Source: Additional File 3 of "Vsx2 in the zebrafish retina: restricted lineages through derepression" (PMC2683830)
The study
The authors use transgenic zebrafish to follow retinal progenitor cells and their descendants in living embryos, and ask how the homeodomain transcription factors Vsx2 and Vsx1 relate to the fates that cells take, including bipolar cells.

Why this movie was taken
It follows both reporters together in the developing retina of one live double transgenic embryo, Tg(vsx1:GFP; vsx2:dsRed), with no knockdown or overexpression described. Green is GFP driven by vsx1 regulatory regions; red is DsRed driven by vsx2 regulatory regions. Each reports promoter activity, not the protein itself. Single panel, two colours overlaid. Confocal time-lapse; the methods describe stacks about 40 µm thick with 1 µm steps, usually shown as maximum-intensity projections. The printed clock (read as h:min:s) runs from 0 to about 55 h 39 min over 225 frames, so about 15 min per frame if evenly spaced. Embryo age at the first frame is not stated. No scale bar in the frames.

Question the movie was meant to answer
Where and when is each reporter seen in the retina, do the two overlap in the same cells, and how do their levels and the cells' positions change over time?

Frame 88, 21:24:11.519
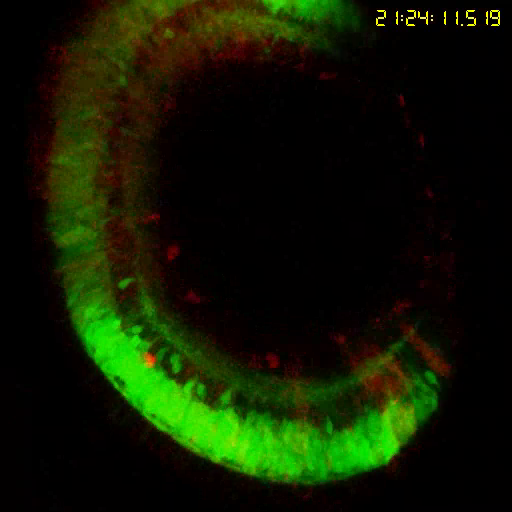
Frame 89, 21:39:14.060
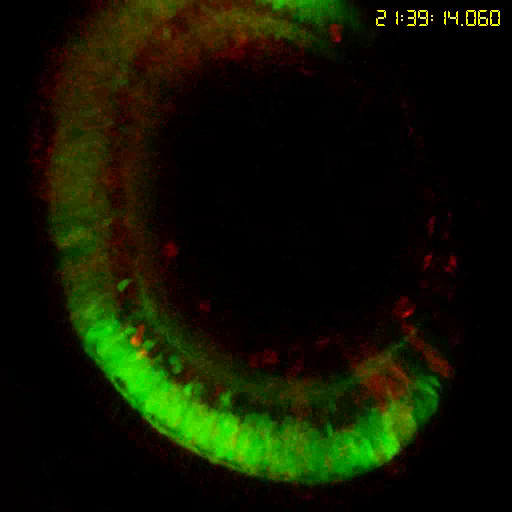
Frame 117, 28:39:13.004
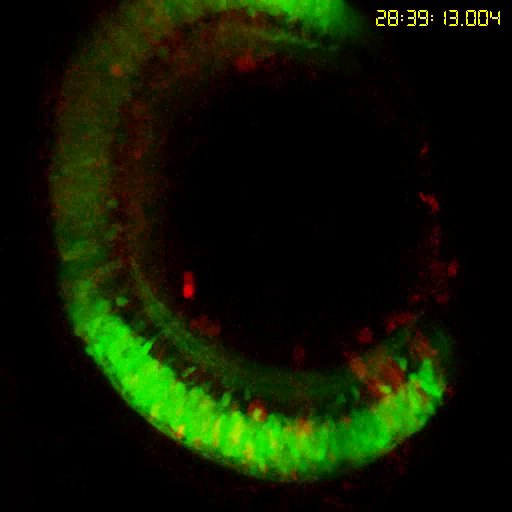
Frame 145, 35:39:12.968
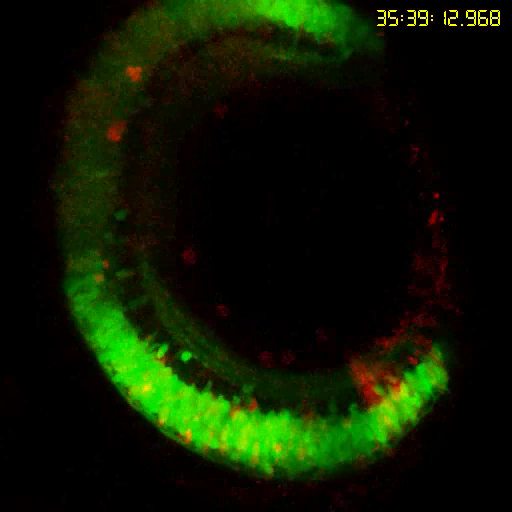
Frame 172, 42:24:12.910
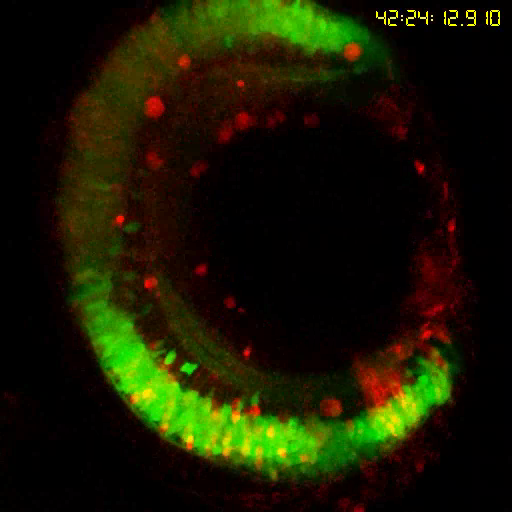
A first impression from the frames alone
A spaced set of vsx2:DsRed-positive somata emerges late inside an almost GFP-only bipolar layer. DsRed faded across the wall during the first 10 h. From about 21-25 h, discrete DsRed-positive somata grow distinct among GFP-only neighbours, before the one-frame DsRed detection jump at 38 h 24 min. They then hold their places for many hours, often with GFP-only cells between them. Loss of inherited reporter alone predicts fading and no new contrast. Inference: a bipolar subset keeps or re-activates the vsx2 promoter, and its somata may avoid one another as a mosaic. Other work describes complementary vsx1 and vsx2 bipolar subsets, but the late, spaced emergence is worth following. The projection cannot separate co-expression from overlap in depth.

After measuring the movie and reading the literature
Late vsx2 reporter-positive bipolar cells, already published
In one zebrafish eye a sparse set of cells in the bipolar layer truly brightens for the vsx2 reporter from about 19 hours into the film, but this is what the source paper says the film shows, and it already describes these cells as evenly spaced.

Three tests that this reading needs cannot be run on the movie: single optical planes, bipolar and Müller markers, and a short-lived reporter. The movie therefore shows brightening, not cell identity or promoter timing.

Early progenitors carry vsx2:DsRed, which fades as vsx1:GFP rises. The first reader saw sparse red cell bodies appear later in the green bipolar layer.

They are real. Red is a haze until about frame 74, then sharpens into discrete bodies that form lasting tracks once the retina is registered and unrolled. Of 10 outer-row tracks in this one eye, 9 brighten 1.5 to 3.3 times before the red detection step at frame 156; the tenth is an older red column. The same measure in the upper wall finds 0 of 3 rising. Points between tracks fall in 7 of 9 cases and rise in 2, so fading neighbours add contrast without explaining it.

The detection step doubles red with green almost unchanged, yet relative contrast falls across it. Red ignores sudden green drops, so bleed-through is unlikely.

Several results cut against stronger claims. Single-cell onset shifts with the threshold, so I make no claim about switching order; absolute-level onsets span frames 76 to 138. Even spacing beats a simple null from frame 95 only weakly (p 0.02 to 0.13, uncorrected), is absent at frames 70 to 88, and is inconsistent in two dimensions. Five central tracks hold relative position closely, but five others do not. Green at red spots equals the surroundings, so co-expression cannot be judged.

Late brightening of a vsx2-reporter minority appears in three of four other movies. In the transplant movie a one-frame red step inflates it.

The source paper already reports the finding. This movie's caption describes a separate subpopulation upregulating Vsx2:DsRed at about 55 hpf. Figure 6 starts at 35 hpf, which places that at 20 h, near the first measured onsets. Figure 4 shows the red cells as green-negative, and Figure 2 shows the same rise with another reporter. The text calls Vsx2 bipolars evenly spaced, probably one type, and slower to differentiate. Figure 1 shows Müller glia are also labelled, and Figure 8 calls its late risers bipolar or Müller, so some may be glia here. A 2023 study repeats the complementary-subset conclusion.

The authors' own reading fits best: a distinct Vsx2 bipolar type differentiates late among Vsx1 bipolars. Re-activation in green bipolars is unsupported. Only per-cell curves remain unplotted.

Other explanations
1) Müller glia: about 10% as main source, likely a minority. Paper puts them deeper in the INL, dimmer, with long processes (Fig 1F-G); the measured row is the outer third. Cannot be excluded without markers. 2) Detection step at 38 h 24 min: below 3%; 9 of 10 tracks rise before it. 3) Retained reporter with fading neighbours: about 5%; between-spot points fall in 7 of 9, so fading does add contrast, but spots gain 1.5-3.3x. 4) GFP bleed-through: below 2%; red ignores GFP drops. 5) True co-expression in vsx1 cells: about 5%; overlay yellow, but a maximum projection explains it and Fig 4 opposes it. 6) Cells drifting into the imaged volume: below 5%; the spots brighten in place, but two gaps also rose. 7) DsRed maturation: does not make the rise, but delays it, so onset is not promoter onset. Mobile red bodies exist as brief flashes, unlike the lasting tracks.

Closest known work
PMC2683830 (opened): the same movie, late rise and complementary subset, with even spacing remarked; left over are only per-cell curves. PMC10212559 (opened, passages): restates complementary vsx1/vsx2 bipolar subsets and vsx2 in S4 bipolars and Müller cells, citing the source; studies mutants, and the passages read do not follow emergence live. PMC3205053 (abstract only): Vsx2 sequences drive a transgene in postmitotic mouse bipolar precursors; no vsx1 contrast. PMC11440617 (abstract only): homotypic exclusion in starburst amacrine mosaics; other cell type.

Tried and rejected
Gain step as the cause (9 of 10 tracks rise first); GFP bleed-through; neighbour fading alone; GFP dip at red spots as proof of exclusion (ratio near 1, uninformative); a firm mosaic claim (1D p 0.02-0.13, 2D inconsistent, not regular at onset); a firm staggered switching order, dropped because onset changes with threshold; S2 as proof of an abrupt rise (one-frame red step).

